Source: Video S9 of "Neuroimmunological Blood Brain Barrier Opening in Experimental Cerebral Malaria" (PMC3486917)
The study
The authors infect mouse strains with different rodent malaria parasites (Plasmodium berghei or P. yoelii) and use intravital confocal microscopy, among other methods, to compare brain blood vessels in cerebral malaria, in very high parasitemia without neurological signs, and in uninfected controls.

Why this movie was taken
It is part of the set on platelet behaviour. A living, anaesthetised CBA/CaJ mouse infected with P. berghei ANKA-GFP was imaged through a cranial window over the cortex at the onset of clear neurological signs. The vessel of interest is a postcapillary venule. Red: Evans blue, an injected plasma marker that binds albumin and labels the vessel lumen. Blue: platelets, labelled with injected anti-CD41 antibody. Unlabelled blood cells exclude the dye and look dark, as ovals or, when moving fast, streaks. The parasites express GFP, but the caption does not mention a green channel. Single panel, 50 frames; printed clock 0.00 to 160.23 sec, about 3.3 s per frame. No scale given.

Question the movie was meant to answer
How do platelets behave in this venule over the recording, and what is the blood flow like?

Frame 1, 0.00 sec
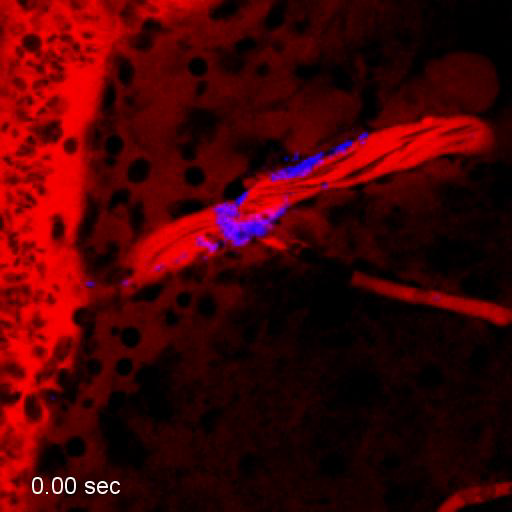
This is blood flow through the cortex of a mouse with cerebral malaria. Postcapillary venules collect blood from capillaries and pass it to larger veins. Normally their endothelium keeps albumin in the plasma, and platelets travel past without sticking. In other inflamed vessels, activated endothelium presents von Willebrand factor and adhesion molecules that capture platelets, which then link to one another through fibrinogen bound by the CD41-containing integrin. The recording tests whether such platelets stay, grow into a plug or wash away, and whether blood still gets past.

The venule already holds a substantial load of platelets. CD41 label forms a dense patch at its narrowed middle, near a small side branch, and a strip along the opposite wall, with scattered platelets beyond. The patch also sends an arm nearly across the lumen in this plane. This placement suggests wall adhesion, though one frame cannot prove it. Blood cells are drawn into long streaks on both sides of the patch, so flow is brisk and blood must be getting past, probably above, below or through gaps in the arm, although its direction is not yet clear. In the large neighbouring vessel, cells appear as separate ovals, suggesting slower movement. Albumin-bound dye also faintly fills the tissue around dark, dye-excluding cells, probably because the barrier has leaked, although out-of-focus vessels could contribute.

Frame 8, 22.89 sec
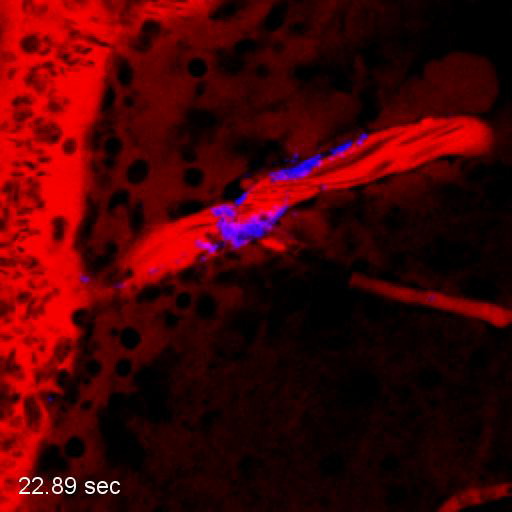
Platelets in the venule behave as a stable, wall-attached deposit while blood keeps flowing past them. Over 23 s the central patch and the strip on the opposite wall hold their places as the blood-cell streaks between them change from frame to frame. That persistence in fast flow strengthens the case for adhesion, probably to activated endothelium and between platelets. The patch's edge loosens slightly, but the deposit neither clearly grows nor sheds. A few platelets toward the large vessel shift slightly toward it, perhaps creeping along the wall, although the venule's visible end shifts too, so a small focus change could explain this.

In the large vessel, most small dark cells are replaced in every frame, so this blood is moving as well. A few larger cells near its wall stay put; they are probably adherent leukocytes, which would fit an inflamed endothelium, though they carry no label here. The direction of flow remains uncertain.

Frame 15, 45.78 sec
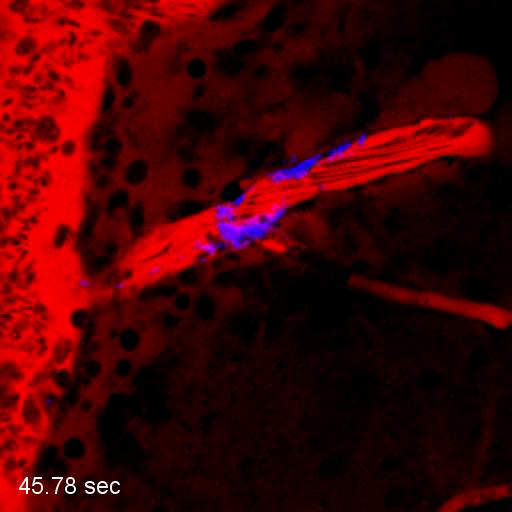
The bulk of the platelet deposit stays anchored and does not spread, and the venule remains perfused. The wall-attached patch and opposite strip keep nearly the same outlines at 46 s, while blood cells still form long, changing streaks between them. The patch's arm into the lumen is less secure: its CD41 signal has fallen by about a quarter since 0 s, whereas the patch itself has not dimmed. Label fading would affect both, so loosely bound platelets are probably leaving the arm, or it is moving out of focus.

The small platelet groups along the wall toward the large vessel shift that way together until about 36 s and then start back, while the dark cells beside them stay put. A shared reversal argues against each group creeping; a small change in focal depth along a sloping wall explains it better.

In the large vessel, small cells turn over every frame, but one large cell near the wall moves only about a quarter of its own length and begins to tilt, while another stays fixed. An adherent leukocyte shifting on its attachment is the likely explanation, adding to the evidence for activated endothelium.

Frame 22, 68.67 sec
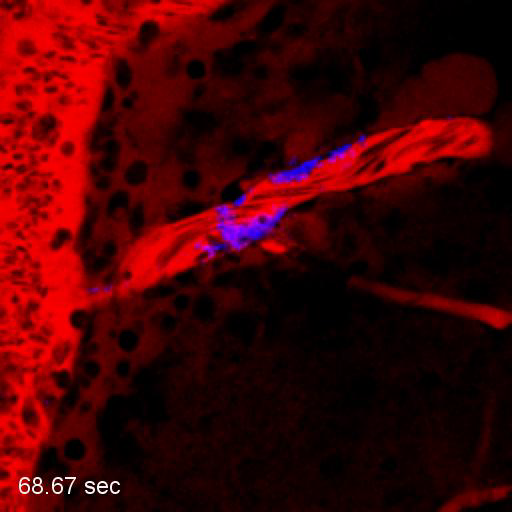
Blood flow through the venule becomes less uniform while the main platelet deposit keeps its hold. From about 49 s, blood cells beside the patch on the large-vessel side change from fine streaks to broader, steeper, slanted ones. The segment beyond the narrowing still has long, parallel streaks at 52 s but turns wavy by 59 s and stays so at 69 s. Slower cells are smeared less during each scan, so cells in these wider segments may have slowed; a change in cell spacing or path could look similar. Between the two platelet deposits the streaks stay fine and long, as expected where the same volume must pass faster through a narrower lumen, and they do not broaden with the others. That argues against a large fall in total flow, and the deposit has not visibly enlarged to cause one.

A short row of two platelet groups appears at the junction between 46 and 49 s, as the group farther from the large vessel fades. That group has probably slipped along the wall, by about two thirds of the length of the large cell in the neighbouring vessel, although a new arrival cannot be excluded. The row then holds. The large cell keeps tilting but barely advances, so firm adhesion now describes it better than crawling.

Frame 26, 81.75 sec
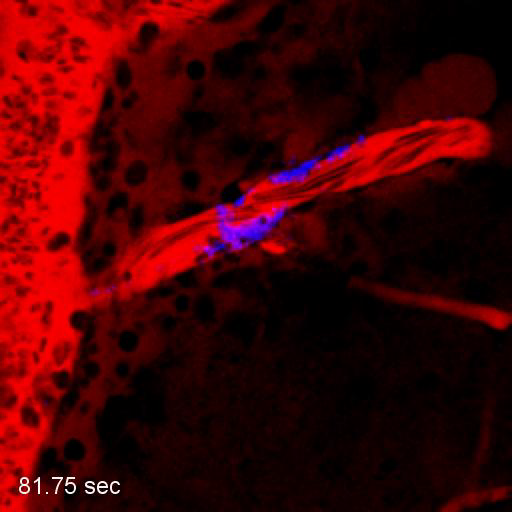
Blood flow through the venule probably becomes somewhat more uniform again, with the main platelet deposit unchanged. The blood-cell streaks stay broad and wavy to about 79 s, and by 82 s they are somewhat finer beside the patch, though still uneven beyond the narrowing. The central patch and opposite strip keep their outlines throughout, so the fluctuation looks like a passing change in pressure or cell supply rather than progressive plugging.

On the large-vessel side, cells run mainly along the wall opposite the patch, leaving plasma with few cells beside the patch-bearing wall. The patch probably deflects cells and leaves a sheltered wake, which would fit drainage toward the large vessel, although no single cell can be followed to prove it. A faint CD41 spot appears intermittently there, perhaps a platelet lingering in slow plasma.

The platelet row at the junction persists, suggesting attachment. The large cells near the neighbouring vessel's wall also hold fast while small cells change every frame.

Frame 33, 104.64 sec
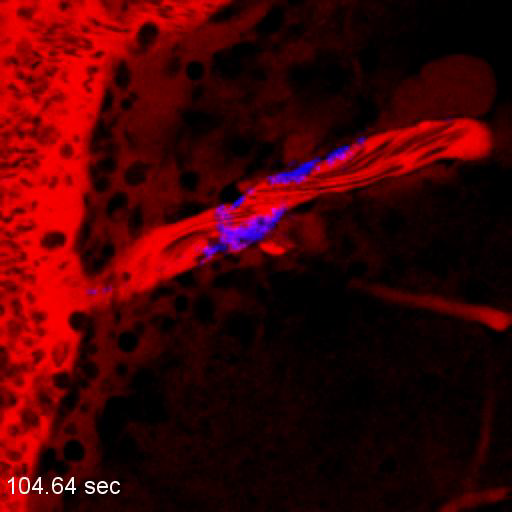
The main platelet deposit remains firmly anchored and the venule stays perfused, with no sign of progressive plugging. The wall-attached patch and the strip keep their outlines from 82 to 105 s, but the patch's arm across the lumen continues to fade and fine blood-cell streaks now show over its place. Blood cells form fine, nearly parallel streaks along much of the venule around 88-98 s, then broader, wavier ones by 101-105 s, so flow or cell supply continues to fluctuate around a stable obstacle.

At 98-101 s, thin blood-cell streaks first run from the venule through the junction into the large vessel. The two lumens are therefore connected, and drainage into the large vessel is the likely reading, although a slow focus change is also bringing this junction into better view. Blood cells also repeatedly enter the region beside the patch, so the sheltered wake I proposed is at most intermittent. The platelet row at the junction lies very slightly nearer the large vessel, too small a shift to establish creeping.

In the large vessel, one presumed leukocyte stays fixed while the other swings from slanted to nearly level and shifts by less than its own length. It is probably pivoting on a local attachment, held in the cell-poor plasma along the wall as small cells pass.

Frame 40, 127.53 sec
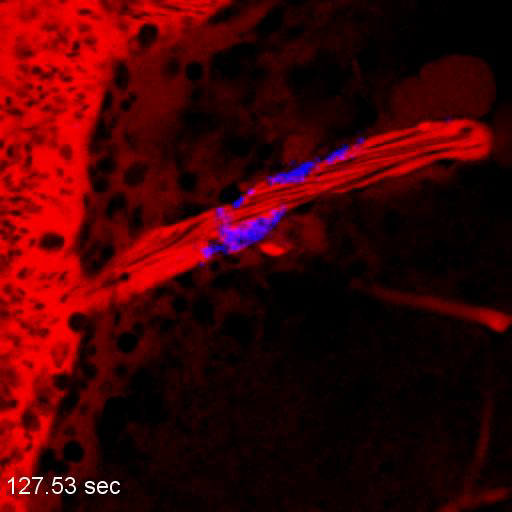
The main platelet deposit stays anchored through another fluctuation in flow, while the small platelet row at the junction is apparently lost. That row is still faintly visible at 121 s and gone by 124 s, although the wall-attached patch and opposite strip keep their outlines. In the same frame, long blood-cell streaks run from the venule through the junction into the large vessel. The row was probably washed off a weaker attachment as cells poured past, but slow focus drift could also hide so thin a group. A CD41 spot appears in the large vessel at 124 s only. Its timing would allow it to be part of the lost row, but nothing traces it there.

The patch's arm has now lost over half its initial CD41 signal, while the patch itself has not dimmed. Blood cells streak across the arm's place, so either platelets have left it or the view has moved to a level where it is thinner.

Blood-cell streaks in the venule go from wavy to finer around 111-121 s, with few distinct cells on the large-vessel side at 118-121 s. Long, parallel streaks then return along the whole venule. Cell supply has probably dipped and recovered, with the lumen still open.

Both presumed leukocytes in the large vessel hold still, and the earlier pivoting has nearly stopped, consistent with firm adhesion.

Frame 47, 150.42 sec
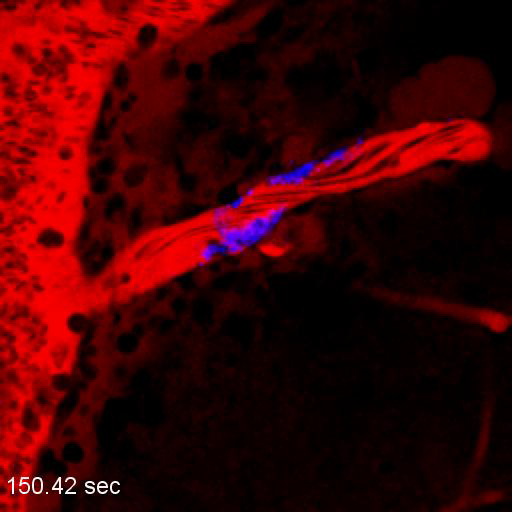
The platelet deposit stays anchored through another change in flow, and the junction row does not return, which favours its loss over a brief focus change. The central patch and opposite strip keep their main outlines. Faint CD41 signal spreads from the far end of the strip toward the lumen, most widely at 144-147 s, and has mostly gone by 150 s, probably platelets held only loosely or passing by.

Blood cells keep streaming through the junction into the large vessel from 131 to 144 s, as parallel, slanted streaks that fade out beyond the opening, as expected if the venule drains there. Within the venule they shift from long, parallel streaks to broader, wavy ones, beside the patch from 131 s and beyond the narrowing mainly by 144 s, while fine streaks persist between the deposits. By 150 s few cells lie beside the patch on the large-vessel side, and the plasma around the junction also holds few cells. This would fit plasma-rich blood draining from the venule, but the flow direction remains unproven.

In the large vessel, the presumed leukocyte near the junction holds fast, and a smaller round cell farther along the same wall also stays put for all 23 s as other cells turn over. It is probably another adherent cell, of unknown type.

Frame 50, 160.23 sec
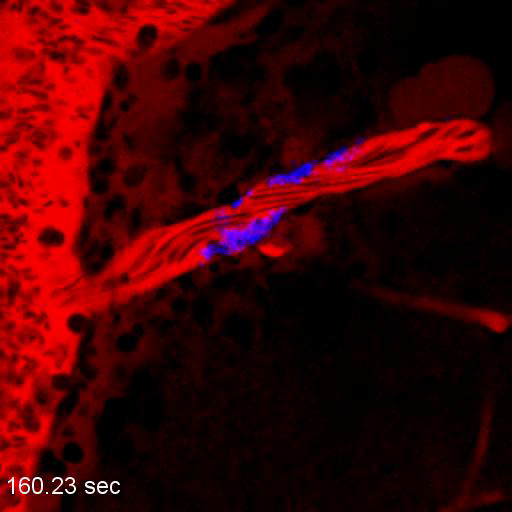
The platelet deposit ends the recording as a stable, wall-attached obstacle that narrows the venule without closing it. Blood cells refill the cell-poor region beside the patch by 154 s. By 160 s they form curved, closely spaced streaks along the whole venule, so the earlier lack of cells was a passing dip in supply. At 157-160 s thin streaks again continue through the junction into the large vessel, as they did from 121 s, so exchange of cells between the two vessels is repeated and drainage in that direction is the best reading, though still not proof.

The plasma beside the junction in the large vessel stays cell-poor at 157 s, after the venule has refilled, and holds more cells at 160 s. Its link to plasma-rich blood from the venule is therefore weak.

The patch and strip keep their main outlines. The patch's arm does not: about 70% of its initial CD41 signal is gone and blood-cell streaks cross its place. Signal spreads again from the far end of the strip into the lumen at 157-160 s, where it had spread at 147 s, so those platelets are probably tethered and moving with the flow rather than passing. The presumed leukocyte and the smaller round cell still hold fast.

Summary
In this inflamed cortical venule, platelets stay attached to the wall while blood keeps moving past. Activated endothelium probably holds them, with integrin-fibrinogen links between platelets, though neither is labelled. At 0 s the CD41-labelled deposit is already established, as a dense patch at the narrowing, with an arm reaching across the lumen, and a strip on the opposite wall. The patch and strip remain to 160 s without clear growth, but the arm loses about 70% of its signal and blood-cell streaks come to cross its place. A small platelet row forms at the junction between 46 and 49 s and disappears between 121 and 124 s. Slow focus drift may contribute to both losses, since the junction becomes clearer while a nearby capillary fades steadily, but the row's loss is abrupt.

Blood-cell streaks broaden beside the patch from about 49 s and beyond the narrowing by 59 s, are finest around 88-98 s, and then alternate between wavy and parallel, with few cells beside the patch near 118-121 s and 150 s before refilling by 154 s. Streaks between the deposits stay fine throughout. Flow pattern or cell supply therefore fluctuates around a stable, non-occluding obstacle. A few larger cells also stay near the large vessel's wall.

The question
Platelets mainly remain as stable wall-attached accumulations that narrow the venule without visibly plugging it. About 96% of the CD41-labelled area is still in place 33 s later. In a companion movie from a mouse with very high parasitemia but no neurological signs, about 5% is in place after 16 s, because platelets there travel with the blood. Losses here are confined to the lumen-facing arm and small groups.

Blood flow continues throughout and is probably brisk, but uneven. The streaks show motion without giving a speed. Drainage toward the large vessel is likely: streaks run through the junction at 98-101 s and repeatedly from 121 s. They also lean the same way as those in a companion movie's branch whose cells are known to enter a larger vessel, which indicates the same direction if the scan order is the same. No cell is followed, so direction is not proven.

The movie answers the question clearly for persistence and patency in this plane, and only partly for flow. One venule and one contrasting recording cannot show how typical this is of cerebral malaria.

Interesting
1. The patch's arm nearly spans the lumen at 0 s, then fades steadily by about 70%, while the patch itself does not dim. Platelets facing the flow may be weakly bonded and removed by shear, leaving a stable wall-bound core. Confidence is low because focus drifts. Fast z-stacks with a fibrin label and sparsely labelled platelets could measure loss and core stability.

2. A large cell and a smaller round cell near the large vessel's wall remain through the recording while small cells turn over. The large one turns by nearly a right angle, mostly between 30 and 120 s, while shifting by less than its length, as if pivoting on one attachment; focus drift may exaggerate this. They are probably adherent leukocytes, which would fit activated endothelium. In another study of this infection, Ly6C-high monocytes rather than neutrophils accumulated in brain vessels (PMC4102563). Confidence is moderate for adhesion and low for identity. CD45, Ly6G, CCR2 and CD8 labels, with ICAM-1 or VCAM-1 blockade, would test this.

3. Round, dye-excluding cells lie in faintly dye-filled tissue just outside the large vessel. They could be resident meningeal or perivascular cells in leaked albumin, or leukocytes that have left the vessel. The resident reading has some support, since perivascular myeloid cells occur in uninfected mice and did not clearly increase in this infection, and monocytes largely stayed inside vessels (PMC4102563). Confidence is low. Leukocyte and glial reporters, a basement membrane label and dye imaging from the moment of injection, with uninfected controls, would distinguish these.

